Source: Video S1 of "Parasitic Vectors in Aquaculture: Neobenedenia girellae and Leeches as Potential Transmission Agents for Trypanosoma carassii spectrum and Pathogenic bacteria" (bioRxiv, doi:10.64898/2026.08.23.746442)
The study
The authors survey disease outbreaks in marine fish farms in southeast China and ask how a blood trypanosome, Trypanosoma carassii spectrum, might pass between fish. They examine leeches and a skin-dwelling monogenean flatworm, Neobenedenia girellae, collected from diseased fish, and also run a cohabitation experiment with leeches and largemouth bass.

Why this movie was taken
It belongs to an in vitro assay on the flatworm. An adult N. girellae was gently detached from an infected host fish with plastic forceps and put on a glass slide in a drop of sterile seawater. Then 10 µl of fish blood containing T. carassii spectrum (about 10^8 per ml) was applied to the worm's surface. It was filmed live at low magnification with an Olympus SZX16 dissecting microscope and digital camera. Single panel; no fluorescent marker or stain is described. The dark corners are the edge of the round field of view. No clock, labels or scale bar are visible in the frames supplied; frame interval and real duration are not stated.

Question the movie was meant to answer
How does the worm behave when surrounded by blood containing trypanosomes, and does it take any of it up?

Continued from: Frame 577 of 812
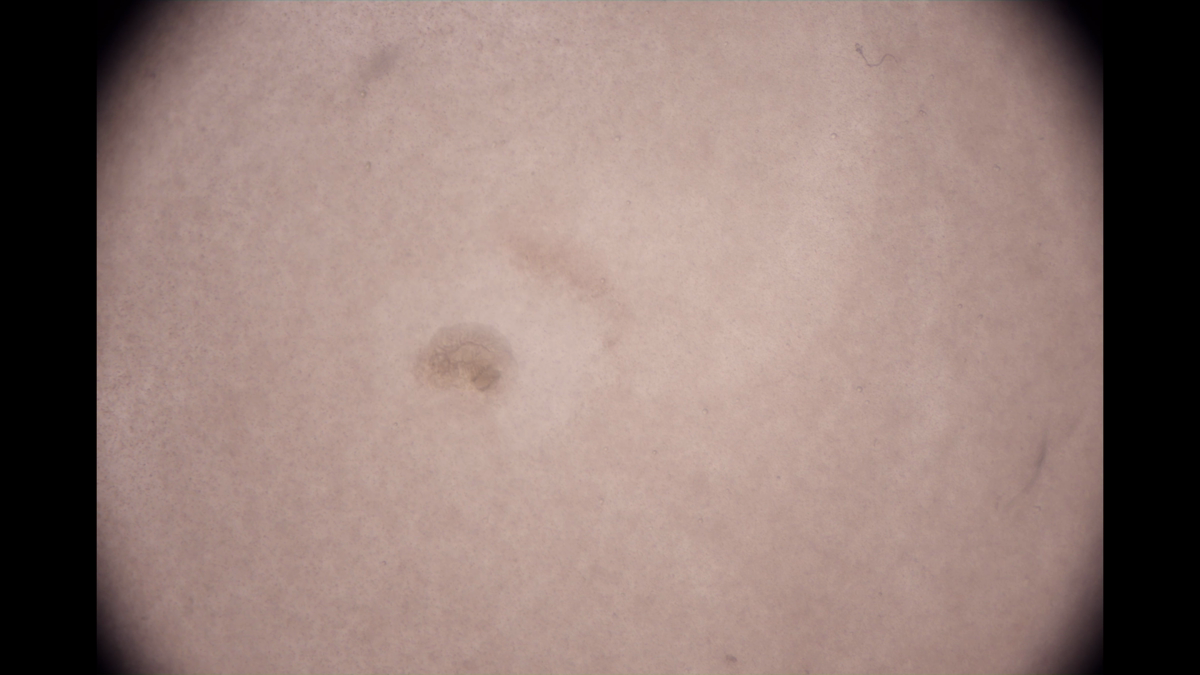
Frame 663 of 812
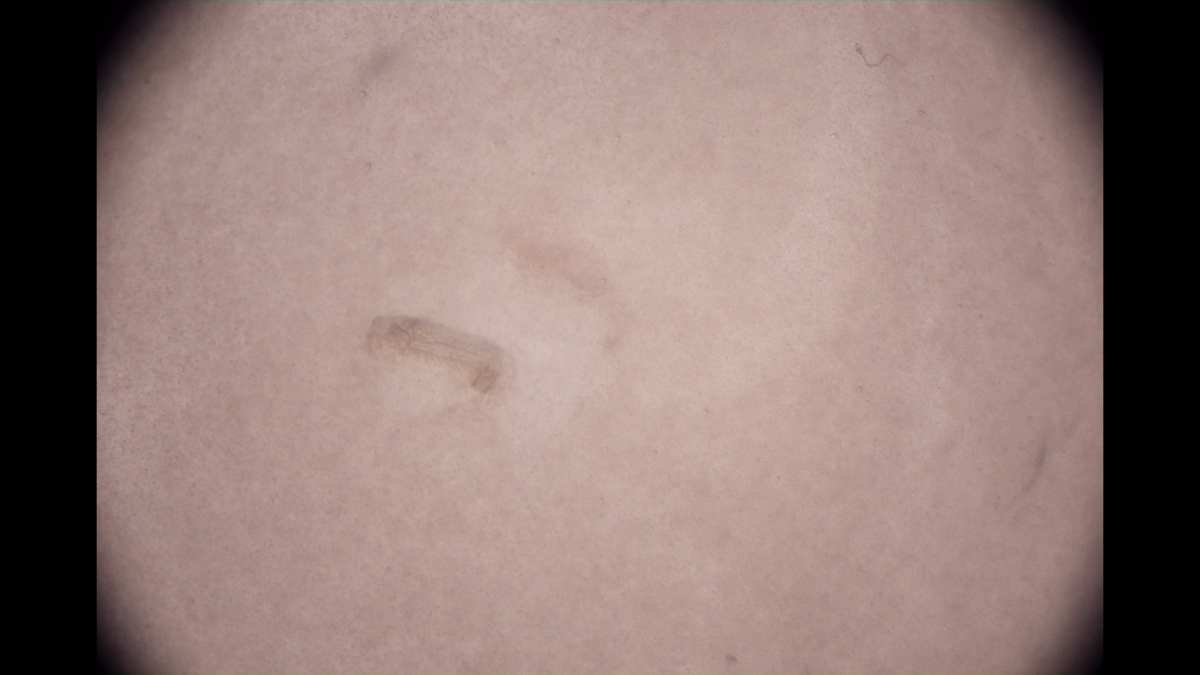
The worm comes out of its curl and searches the side away from the blood arc, still tethered by the haptor. It half-uncurls, curls again with its head beside its rear, then reaches outward, first broad and then longer and narrower, before swinging back part-way toward the arc's side. Circular muscles probably drive the lengthening, and relaxation of the inner longitudinal muscles would let the body straighten.

The dark front edge reappears at full reach, far from the arc. The contact posture is therefore not specific to the concentrated blood, and is better read as general testing of the surface or a brief grip.

As the worm swings back, the leading margin of its front body darkens into a patch beside the rounded pharynx-like structure. It is brown like the surrounding tissue, not red like the arc, so a folded or bunched margin or swept-up material is more likely than a fresh red meal.

The ground just swept is paler than before, with a sharp border. The surrounding tinted layer may be thin, settled blood that the body wipes aside, so the worm could still be meeting blood here; swallowing might add to the clearing. The long gut-like lines remain brown, and the arc persists.

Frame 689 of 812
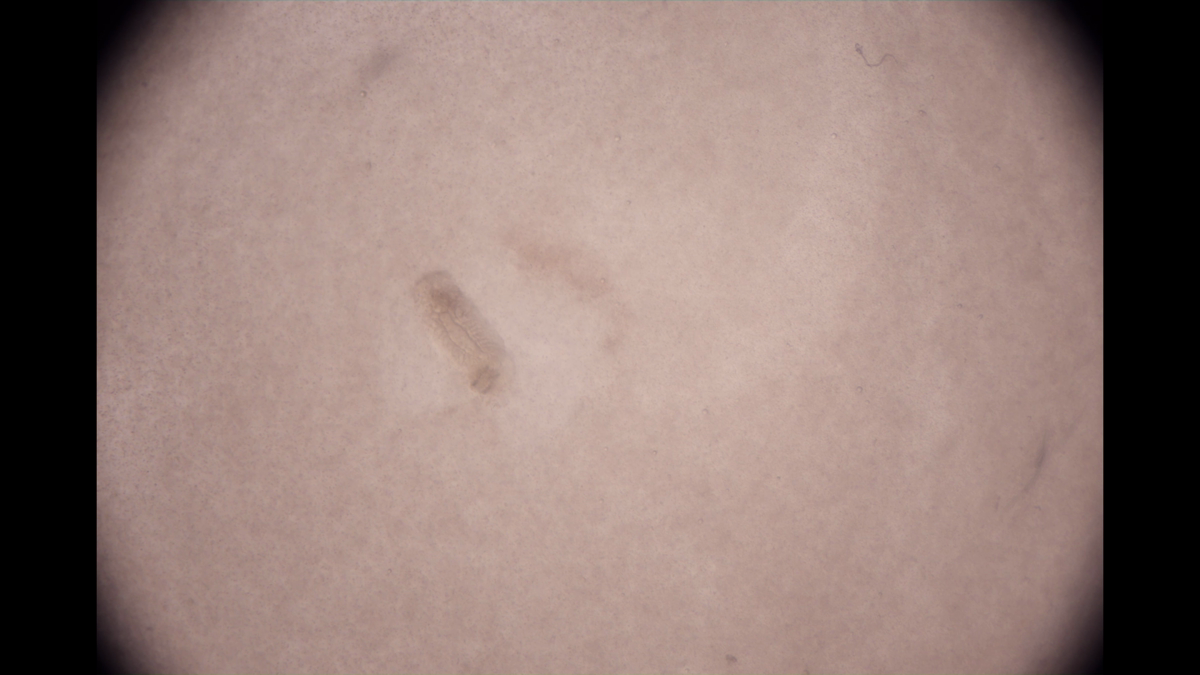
The worm continues its swing back toward the blood side, moving in steps around the fixed haptor. It holds still at first, then its front rounds up and the body shortens and pivots. It lengthens again, nearly pauses with its front edge squared off, and finally rounds and pivots once more. Short contractions, probably stronger on the side facing the arc, seem to alternate with brief re-extensions. The dark front margin is lost as the first swing begins, as expected if the worm must release or lift its front edge before moving.

The dark patch behind the head grows darker and spreads from the leading margin across the pharynx-like structure. Because it changes place within the body, it is not simply the pharynx. Bunched tissue, swept-up mucus and settled blood, or shifting gut contents could each produce it. Its colour still matches tissue more than the arc.

The head has not reached the arc, and clear water still separates them, so no feeding on the arc is possible during this interval. The arc itself is little changed. The paired gut-like lines show clearly but remain brown. The pale swept area persists, consistent with settled blood having been wiped away.

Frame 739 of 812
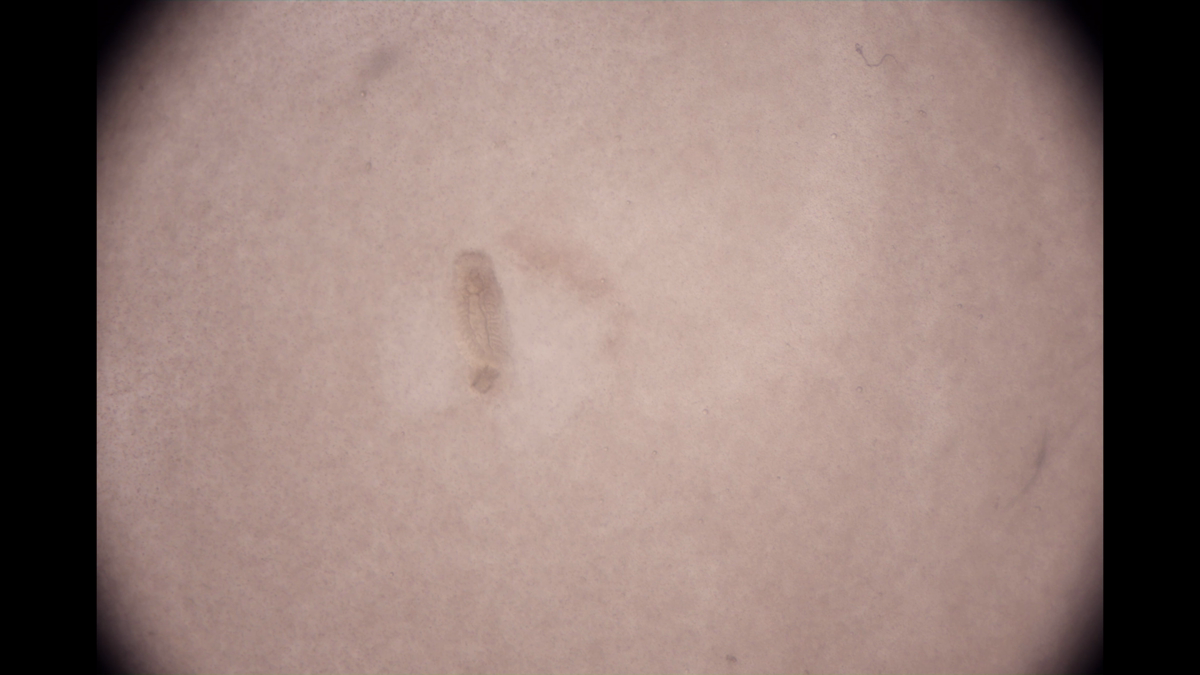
The worm ratchets its way back to the blood, and its head ends close to the end of the arc farthest from the speck. It first pivots gradually while short, then lengthens straight ahead, slightly away from the arc, with the dark front edge showing at full stretch. It then shortens quickly with a rounded front, swings toward the blood and re-extends more modestly. The dark edge again appears at the end of a reach and goes on retraction, which suits a brief test or grip of the glass between turns.

The head seems to stop just short of the arc, which keeps its shape, so there is still no sign of feeding on it. As the body straightens, two long lines converge on a small rounded structure behind the head. This supports reading them as gut limbs leaving the pharynx, though reproductive ducts could also lie there. They remain brown.

The dark patch over the front body persists through the longest stretch, so simple shortening cannot explain it. Its brown colour does not identify it as blood.

Pale ground flanks the body as a fan around the fixed haptor, within the head's reach. Much of it was already pale at the start, but it is clearer and more sharply edged where the body has since swept, which supports wiping.

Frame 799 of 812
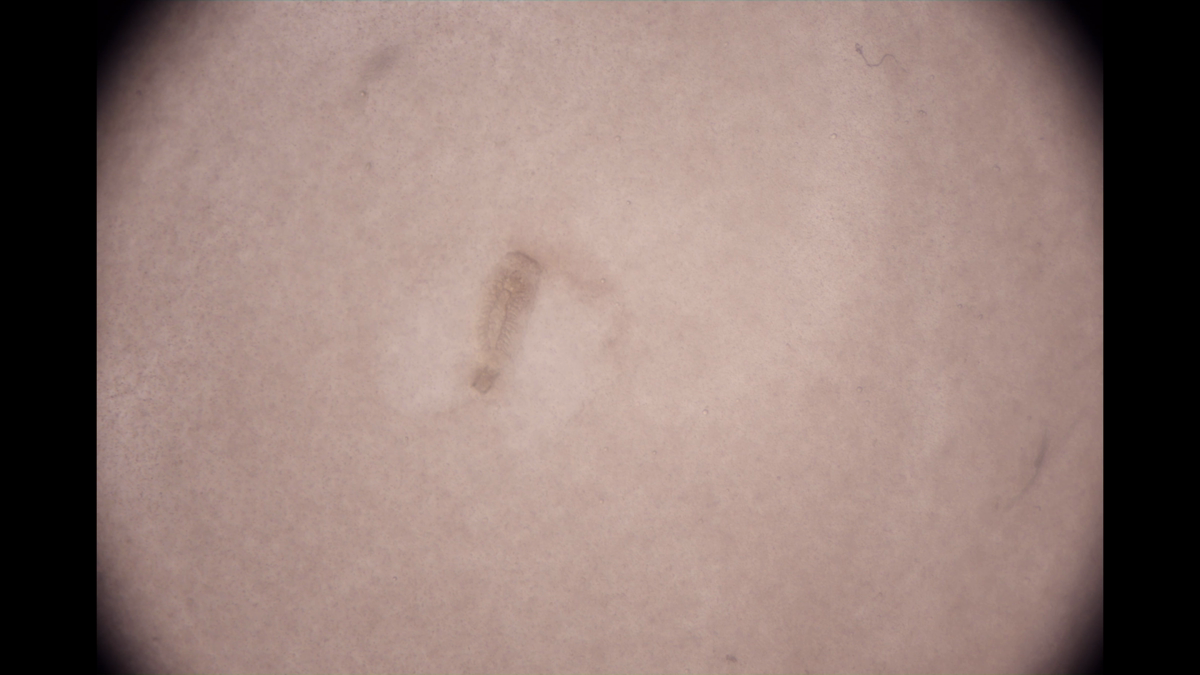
The worm completes its return and brings its front end back into contact with the blood, near the end of the arc farthest from the speck, in the direction of its first reach in the movie. It pivots slightly while a little shorter, lengthens with its front squared off and holds beside the end of the arc for a while. It then shortens, rounds its front and swings more quickly into the blood. The haptor stays fixed, so the worm is still searching from one anchor rather than crawling, and its repeated departures look more like parts of that search than lasting avoidance.

The dark, curved front margin returns at contact, probably as the head edge bends or presses on the glass. The rounded structure behind it, probably the pharynx, is clear but not visibly protruded.

Blood around the head looks more diffuse, which the arriving head could cause by stirring; swallowing is possible too. The front body carries the dark patch gained on the far side before this contact, so this blood did not cause it, and it persists whether the worm is long or short. The gut-like lines remain brown, so repeated contact with blood is clear, while ingestion, and any uptake of trypanosomes, remains unproven here.

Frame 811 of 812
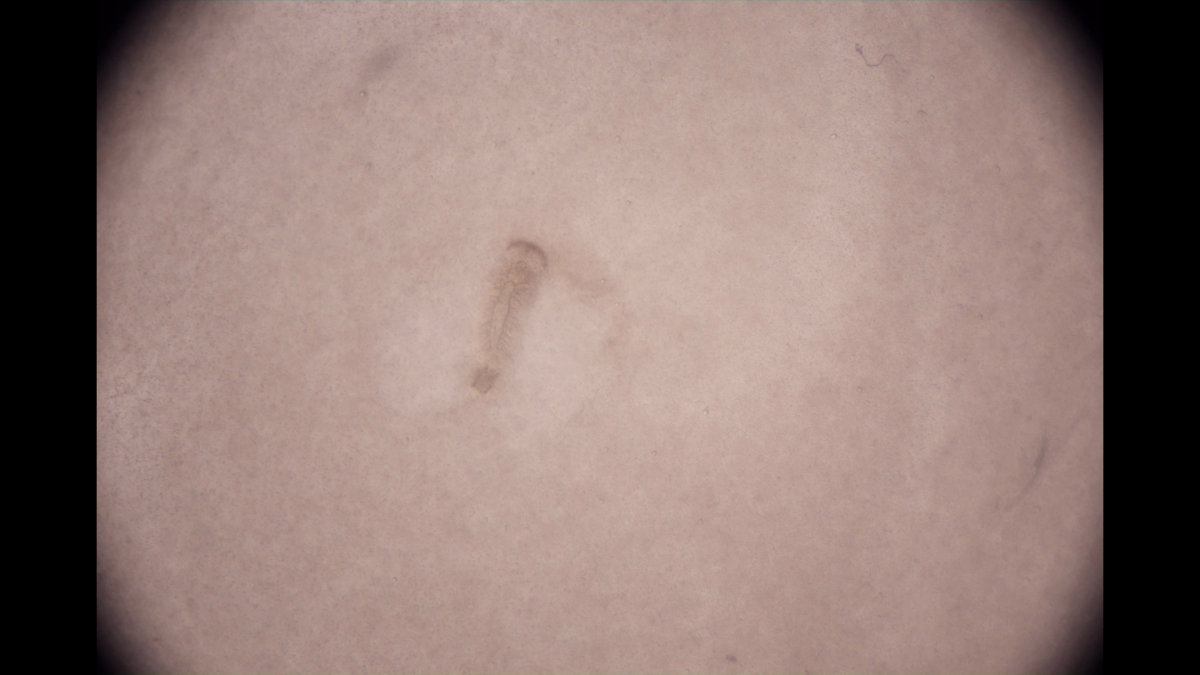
The worm keeps its head in the blood near the end of the arc and then reaches a little further into it, so the movie ends during contact, not withdrawal. It stays almost still for most of the interval, then lengthens by about a tenth and narrows quickly near the end while the haptor holds its place, probably by circular muscle contraction.

As the head advances, its front margin grows from a thin line into a much broader, darker, curved cap. The full contact posture therefore develops with this forward push, probably as the front edge bends down or presses on the glass; blood gathered against it could add to the darkness.

The dark patch over the front body hardly fades as the body stretches, so shortening does not account for it. It is still closer in colour to the worm's own tissue than to the blood arc, and could be bunched tissue, material stuck to the surface or gut contents. The probable pharynx is not visibly protruded, the gut-like lines stay brown and the arc persists. The worm repeatedly searches and revisits blood, but these frames do not show ingestion; trypanosome uptake would need examination of the gut contents.

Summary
An adult *N. girellae* stays anchored by a posterior knob, almost certainly its haptor, and uses its muscular, boneless body as a searching arm. The body reaches about 1.6 times its short, straight length and swings through roughly 250 degrees around the anchor. Circular muscles probably lengthen it, longitudinal muscles shorten it, and one-sided contraction turns it. No clock is shown, so times are frame numbers. The head starts beside the blood (frame 1), touches it at 29–47 and again at one end of the arc at 141–165, pauses at the other end around 293, and turns away by 325. It returns by 439, contacts the arc's middle at 495, leaves by 527 and curls beside the haptor by 577. It searches the opposite side (613–663), where a dark brown patch forms at the margin of the front body, then spreads over the pharynx region by 689 and stays. The worm returns by 799, in the direction of its first contact, and ends stretched into the blood (811). A pale fan within the head's reach is largely present at the start and becomes clearer and sharper where the body sweeps. The arc persists and the gut-like branches stay brown.

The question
The movie partly answers the question. Behaviour is clear: the worm stays attached, sweeps repeatedly, and returns to blood after leaving it. It shows no lasting avoidance, but without a blood-free control, attraction is unproven. Uptake is not shown, although the supplement describes this movie as ingestion. No pharynx protrusion or swallowing is visible, the gut-like branches never clearly redden, and the visible blood in the arc is the same to within a few percent before and after the contacts at 439–495. Small or dilute meals would go unseen. The front patch is a real, lasting darkening, but its colour matches tissue more than the arc. Trypanosomes cannot be resolved here. The companion movie, described as one hour after feeding, does show a small wriggling body inside a fluid-filled chamber of a worm's tissue, so uptake is plausible from that evidence and not from these frames.

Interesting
1. The dark patch appears while the worm is away from the arc (about 641–689) and persists through full stretch. It may be a bunched margin, swept-up mucus and settled blood, or gut contents. The change is clear; its cause is not. Higher magnification from above and below, with labelled red cells, would separate these.

2. The front margin often becomes dark and curved at full reach, including away from the arc (623–641, 723), and is lost on retraction. This may be brief adhesion or surface testing by the head. I am moderately confident of the association, less of the mechanism. Side views or interference reflection imaging through the glass would show contact.

3. The arc stays coherent along the rim of the pale fan despite repeated disturbance, and strands appear near the head at 395 and 495. Wiping may push settled blood to this rim, and worm mucus or clotting may bind it there, perhaps holding parasites near the mouth. This is a guess. Lectin staining for mucus, and comparing anticoagulated with untreated blood, with and without a worm, would test it.

